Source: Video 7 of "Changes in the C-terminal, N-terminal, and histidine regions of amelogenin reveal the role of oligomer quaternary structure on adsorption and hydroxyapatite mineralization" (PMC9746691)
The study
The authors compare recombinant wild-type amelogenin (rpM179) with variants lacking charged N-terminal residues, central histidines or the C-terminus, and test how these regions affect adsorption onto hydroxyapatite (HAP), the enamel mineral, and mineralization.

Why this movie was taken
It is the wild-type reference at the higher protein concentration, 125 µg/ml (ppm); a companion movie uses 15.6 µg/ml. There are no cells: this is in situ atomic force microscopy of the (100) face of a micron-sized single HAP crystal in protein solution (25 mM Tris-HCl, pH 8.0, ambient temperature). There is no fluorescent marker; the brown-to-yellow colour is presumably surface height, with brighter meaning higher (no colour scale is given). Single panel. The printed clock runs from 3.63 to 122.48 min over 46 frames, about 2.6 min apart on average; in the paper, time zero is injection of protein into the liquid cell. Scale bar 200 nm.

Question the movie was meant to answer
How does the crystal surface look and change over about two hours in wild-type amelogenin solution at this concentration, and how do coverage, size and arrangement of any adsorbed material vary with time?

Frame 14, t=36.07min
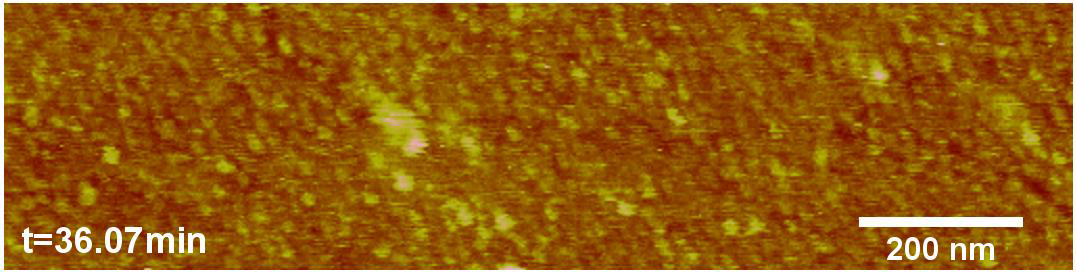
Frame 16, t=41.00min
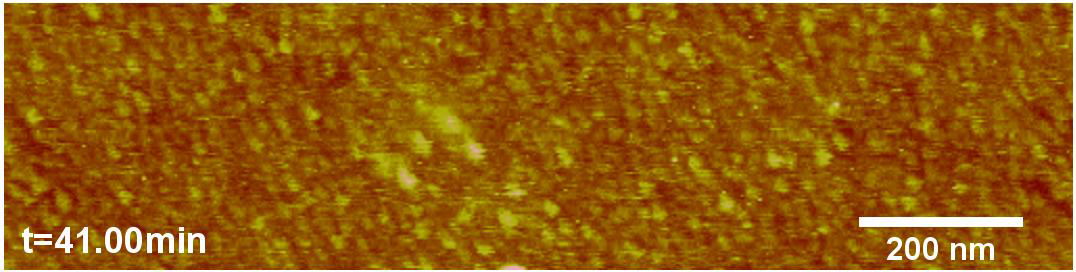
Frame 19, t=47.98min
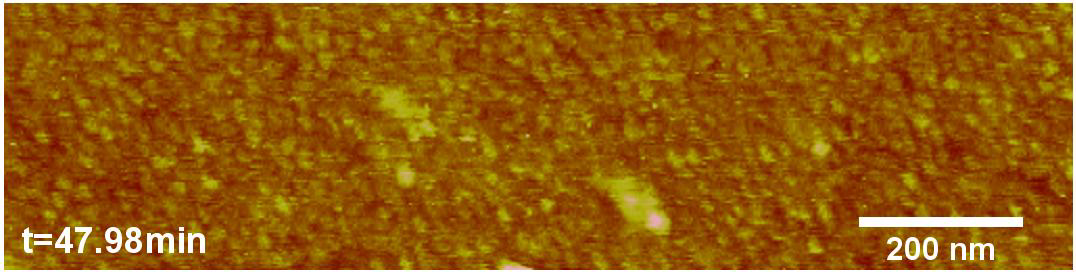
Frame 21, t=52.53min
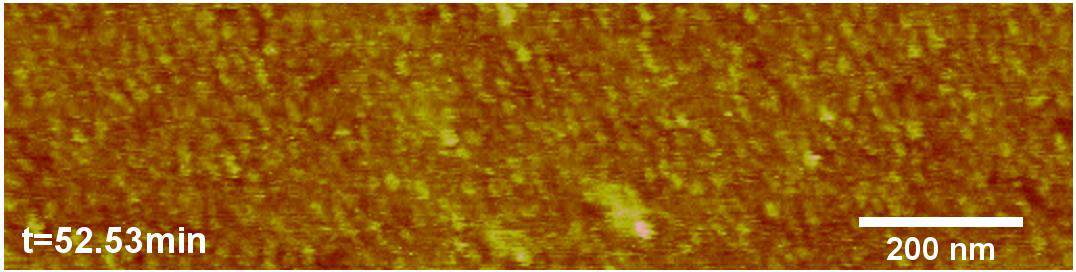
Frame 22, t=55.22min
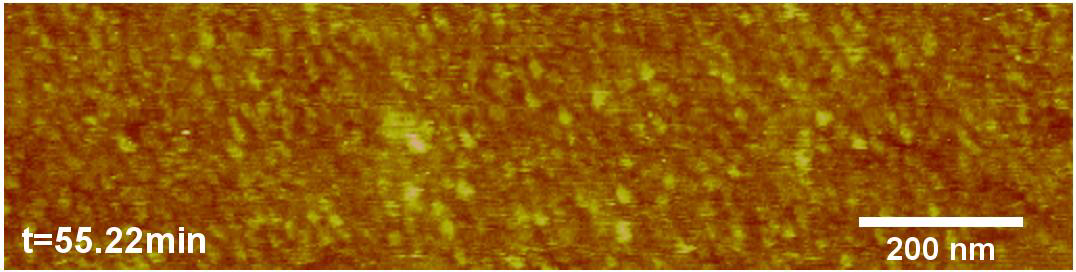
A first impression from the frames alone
Upper protein switches between fixed sites about 65 nm apart rather than sliding freely. Frames, by eye from the close-ups: relative to the anchored particle, the patch peak falls at nearly the same offset at 36.07, 41.00 (low remnant) and 43.35 min. The neighbouring cluster shows two peaks at nearly the same offsets at 38.48 and 41.00 min, and a low grain already stood near one of them at 36.07 min. At 50.12 and 52.53 min the peak that my note called a roughly 40 nm slide falls within about 15 nm of that neighbouring site, while a faint ridge remains near the first site. Re-occupation of a previously used site therefore explains the event at least as well as sliding. Inference: a few discrete docking spots, either crystal defects or firmly bound oligomers, may stay fixed while their load is exchanged, so the apparent movement is a change in occupancy. The background describes adsorption but not multi-state docking sites above a saturated layer.

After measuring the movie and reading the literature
Two-site protein switching: positions real, docking untested
In one event, raised protein on a coated enamel-mineral crystal shows up in two neighbourhoods about 55-70 nm apart, but returns are mostly to nearby rather than identical spots, the supposed alternation is not seen, and the patch shapes may be partly doubled by the scanning tip.

What cannot be settled comes first. The claim that protein switches between two fixed docks needs the two heights to alternate, the same spots to be re-used, and ideally a view of the bare crystal and faster frames. Alternation was tested and not found, with only eight frames. Same-spot return came out ambiguous. The last two cannot be tested with this material.

Positions were measured after registering on base-layer grains and again locally in the event window. The first reader's coordinates are largely right. The older patch peaks within 6 px of one place in frames 14-17, and the neighbouring cluster has its outer peak 70 nm away in frames 15-16. Over frames 14-26, 10 of 14 listed peaks lie in one neighbourhood, 4 of 14 in the other, and none in the 34 nm between. This favours the reader over free, uniform wandering, and corrects my first draft.

Within each neighbourhood, however, the spots are not identical. The 50-52 min peaks average 19 nm from the neighbour's earlier peak, and the 55-64 min group lies 16 nm from the first patch, offsets of about one grain. The first patch was still raised at 41 min, so its return at 43 min is not a refilling. Both areas were occupied together at 38-41 min.

Reappearance near earlier spots, 8 of 22 arrivals against 2% expected, looks like docking, but the H8 and H3 movies exceed chance too. Among ten revisits listed here, eight passed through at least one low frame, two did not, and half of those eight landed over 10 px away. Grains flickering across the threshold remain a sufficient explanation.

Patch shapes deserve caution. In 17 of 24 distinct tall objects the upper-left offset is the highest of four directions; in seven it is not. Texture with tall objects masked repeats at the same 43 nm offset, 4.6 standard deviations above background in frames 1-27 but only 1.9 in frames 1-6, and at most 1.0 in three other movies. The neighbour's double peak has this spacing. A second tip apex is likely but untested, and the ridge left in frames 18-19 does not fit a simple ghost.

The paper reports a sparse second layer and weak oligomer-oligomer binding, and prints the 41 min frame in Fig. S3A. It tracks no positions in the passages read. What is new is a registered set of positions from one event; docking, exchange and short hops remain undecided.

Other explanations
Fixed docking sites with exchanged load, about 15%. For: no listed peak in the 34 nm gap (0 of 14); A repeats to about 2 px; 8 of 22 new arrivals in frames 9-27 fall within 12 px of an earlier spot against 2% expected; of 10 listed revisits, 8 had at least one gap frame below the random p95, so true vacancy is possible. Against: 4 of those 8 return more than 10 px away; 2 of 10 never emptied; H8 (7/33 or 9/32) and H3 (59/102) exceed their nulls too; long-lived grains crossing threshold inflate all these counts.
Sliding or short hops, about 20%. For: frames 17-23 can be read as 418, 426, 464, 462, 434, 433 px. Against: both areas were high together in frames 15-16, so at least two objects existed, and identity cannot be followed.
Real aligned patches as the source of the tails, about 30% (overlaps). For: ridge-only frames 18-19. Against: same offset in masked low texture; not in three other movies, although those are other crystals and possibly other tips.
Registration error: at most about 5 px locally, too small for the 55-70 nm steps, but not negligible for the 16-19 nm offsets in frame 25. Repeated frames: none found.

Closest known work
Nearest opened: PMC9746691 (source): same movie, sparse weakly bound second layer and exchange; it does not follow positions. Left as new: only the registered positions in one event, with no established mechanism. PMC9813222 (passages opened): double-tip images are called one of the most frequent AFM artefacts; same kind, different sample (myosin V). PMC12123461 (passages opened): high-speed AFM of desorption from ordered peptide wires, limited to domain edges or defects; no comparable protein multilayer. PMC7883093 (opened, one passage returned): Spike S1 on oxides; not compared further. PMC4324961 (search entry only): cytochrome c on an electrode. Tao et al. 2019, origin of this movie: not found in the searches, not read, and may discuss these patches.

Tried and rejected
Registration including the frame border locked falsely to zero shift, discarded. First reoccupation script crashed, rewritten. My earlier statement that peaks fill in between the two sites is withdrawn: the local re-registration shows two groups and an empty gap. My earlier verdict 'not real' is withdrawn with it. My earlier statement that the doubling is present from the first frames is weakened: masked frames 1-6 give 1.9 SD. Per-sighting tail fraction (93% of 60) replaced by distinct objects (17 of 24). Turnover looked higher here (43-52% persist to the next frame, against 65-77% H8 and 68% H3), but thresholds and densities are not matched, so not used. Registration past frame 28 is unreliable.

